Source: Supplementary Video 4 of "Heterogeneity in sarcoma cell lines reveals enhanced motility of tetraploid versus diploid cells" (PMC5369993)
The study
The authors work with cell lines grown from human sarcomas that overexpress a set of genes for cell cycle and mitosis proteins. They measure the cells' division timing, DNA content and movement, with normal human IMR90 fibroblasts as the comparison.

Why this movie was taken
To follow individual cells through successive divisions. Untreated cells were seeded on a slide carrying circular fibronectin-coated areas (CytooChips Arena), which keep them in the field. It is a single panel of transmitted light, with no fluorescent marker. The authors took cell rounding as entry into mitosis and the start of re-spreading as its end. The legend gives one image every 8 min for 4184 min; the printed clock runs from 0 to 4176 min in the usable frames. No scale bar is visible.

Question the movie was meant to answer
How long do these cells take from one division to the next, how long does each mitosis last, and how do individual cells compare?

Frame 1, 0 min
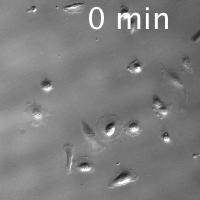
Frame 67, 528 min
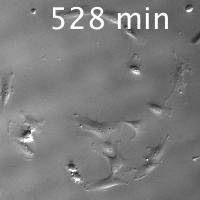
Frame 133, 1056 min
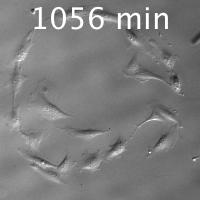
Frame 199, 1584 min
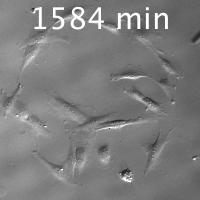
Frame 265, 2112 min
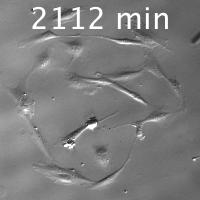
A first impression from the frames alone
A cell that never properly spreads still enters mitosis, and its daughters spread at once on the same spot. Frames: one cell stays compact with only a thin skirt of margin for almost 12 h. It becomes a smooth sphere at about 712 min and cleaves at about 760 min; by 784–832 min its daughters are flattening nearby. The local substrate therefore supports spreading, so the mother's block was probably in the cell. Established: untransformed fibroblasts generally need adhesion and spreading to pass G1, but a cell already past that point can finish its cycle. Inference: either it was seeded in S/G2 and stayed poorly spread until division renewed its adhesion machinery, or this tumour cell has partly uncoupled cycle progression from spreading.

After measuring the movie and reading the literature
Slow-spreading sarcoma cell flattens before dividing
One sarcoma cell that looked unspread for half a day in fact had a thin moving margin and flattened for about an hour before it rounded up and divided, so it does not show division without spreading, although a second cell in the same movie did divide without any flattening that we could see.

What is missing comes first: there is no cycle-phase or adhesion marker, the seeding time is unknown, and cells were picked by hand. Cause is therefore untested.

A fibroblast-like cell placed on fibronectin normally attaches, pushes out a thin skirt, flattens and elongates. The first reader chose one sarcoma cell that seemed to fail at this for twelve hours yet divided into daughters that spread on the same spot, and asked whether division had escaped the need for spreading or had reset adhesion.

The division is real. The cell keeps its place, is a sphere by 712 min and is cleaved at 760 min. Both daughters can be followed as they flatten; another elongated cell arrives separately from the top edge. They lose most of their relief about 30 to 70 min after cleavage.

The premise is too strong. The mother carries a thin moving margin for hours, and from about 75 min before rounding it thins: contrast falls from about 224 to 184 and refractile pixels halve, before both jump in mitosis. A windowed footprint grows from 372 to 545 pixels, but a fixed single-frame threshold shows no growth, so I rely on the thinning, not the area. The cell was compact and slow, but attached and flattening before it divided.

Across five cells followed by eye, four had flattened or carried a broad skirt before rounding. One had not: an early compact cell rounded about 90 min into the movie and cleaved at 136 min without visible thinning. What it did before filming is unknown. Its daughters stayed compact for about 100 min, which speaks against division restoring spreading. In the other sarcoma movie one long-lived disc cell elongated about 9 h before it rounded, so leaving the compact state did not need division there.

Timing does not demand uncoupling. Parental lines take about 21 to 50 h between mitoses, so a cell rounding at 11.8 h was probably at least 9 h into its cycle at the start. Clones of these lines can cycle in about 13 to 15 h, which weakens this to 2 to 3 h.

In the parts read, the source paper uses rounding and re-spreading only to time mitosis. Cycling without spreading is published for N2A and CHO cells (PMC3535415). Nothing established remains as new: one cell, with an ordinary explanation, and one ambiguous companion worth only a systematic count with phase reporters.

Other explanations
1) Division renews the adhesion machinery: about 12%. For: 2 of 2 daughters become flatter than the mother ever was. Against: the mother thinned before rounding; 1 of 1 long-lived disc cell in the other sarcoma movie elongated by frame 76 without division and rounded only at about frame 143-144, about 9 h later; the early compact cell's daughters were still compact about 100 min after cleavage. The other-movie cell is from the other line. Adhesion was not measured.
2) Cycle uncoupled from spreading: about 8% for this cell. For: the early compact cell (1 of 5) divided with no visible flattening, and cycling cells can do this (PMC3535415). Against: the index cell was attached, had a margin and thinned before mitosis; the early cell's history is hidden. Neither cell's G1 was identified.
3) Poor local fibronectin delaying the mother: possible and compatible with the best explanation; untested. Daughters spreading on the spot argue only weakly against it, since they may deposit or reuse matrix.
4) Immigrants mistaken for daughters: under 2%.
5) Display, focus or compression artefact: under 3% for rounding and cleavage, but perhaps 15% for the growth of the faint footprint, which the fixed threshold does not reproduce.

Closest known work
PMC3535415 (opened by passages), nearest: cycling N2A and CHO cells rounded by actin drugs still pass G1, S and G2/M; post-mitotic spreading rises through G1. Same: cycle does not require spreading. Differs: drugs, synchronised cells; here an untreated sarcoma cell. Left as new: nothing established; only one anecdotal sarcoma example.
PMC4110749 (opened by passages): dividing replated human stem cells came mainly from those plated in G2. Same logic for phase at plating; other cell type, survival at issue.
PMC6122981 (opened by passages): adhesion area rises G1 to S and falls in G2. This runs against expecting more spreading just before mitosis, though adhesion complex area is not cell thickness and was not visible here.
PMC6310885 (search abstract only): isotropic and anisotropic spreading in fibroblasts and cancer cells, over minutes to 2 h, far shorter than here.
PMC10104879 (search abstract only): mitotic cells cannot spread on newly bound matrix.

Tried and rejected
A check's segmentation lost the thin margin and flat cells after frame 105; areas over 2000 px in a check are merged neighbours and are not used. The bottom cell could not be segmented, so it is judged by eye. The footprint measure recovers visible spreading in the other sarcoma movie (367 to about 750 px, contrast to about 70) but returns 0 once that cell is very flat. IMR90 areas not compared: different optics and scale. Withdrawn after re-checking: the statement that no unspread cell divides (early compact cell), and the firm 9 h bound on cycle age (faster clones).

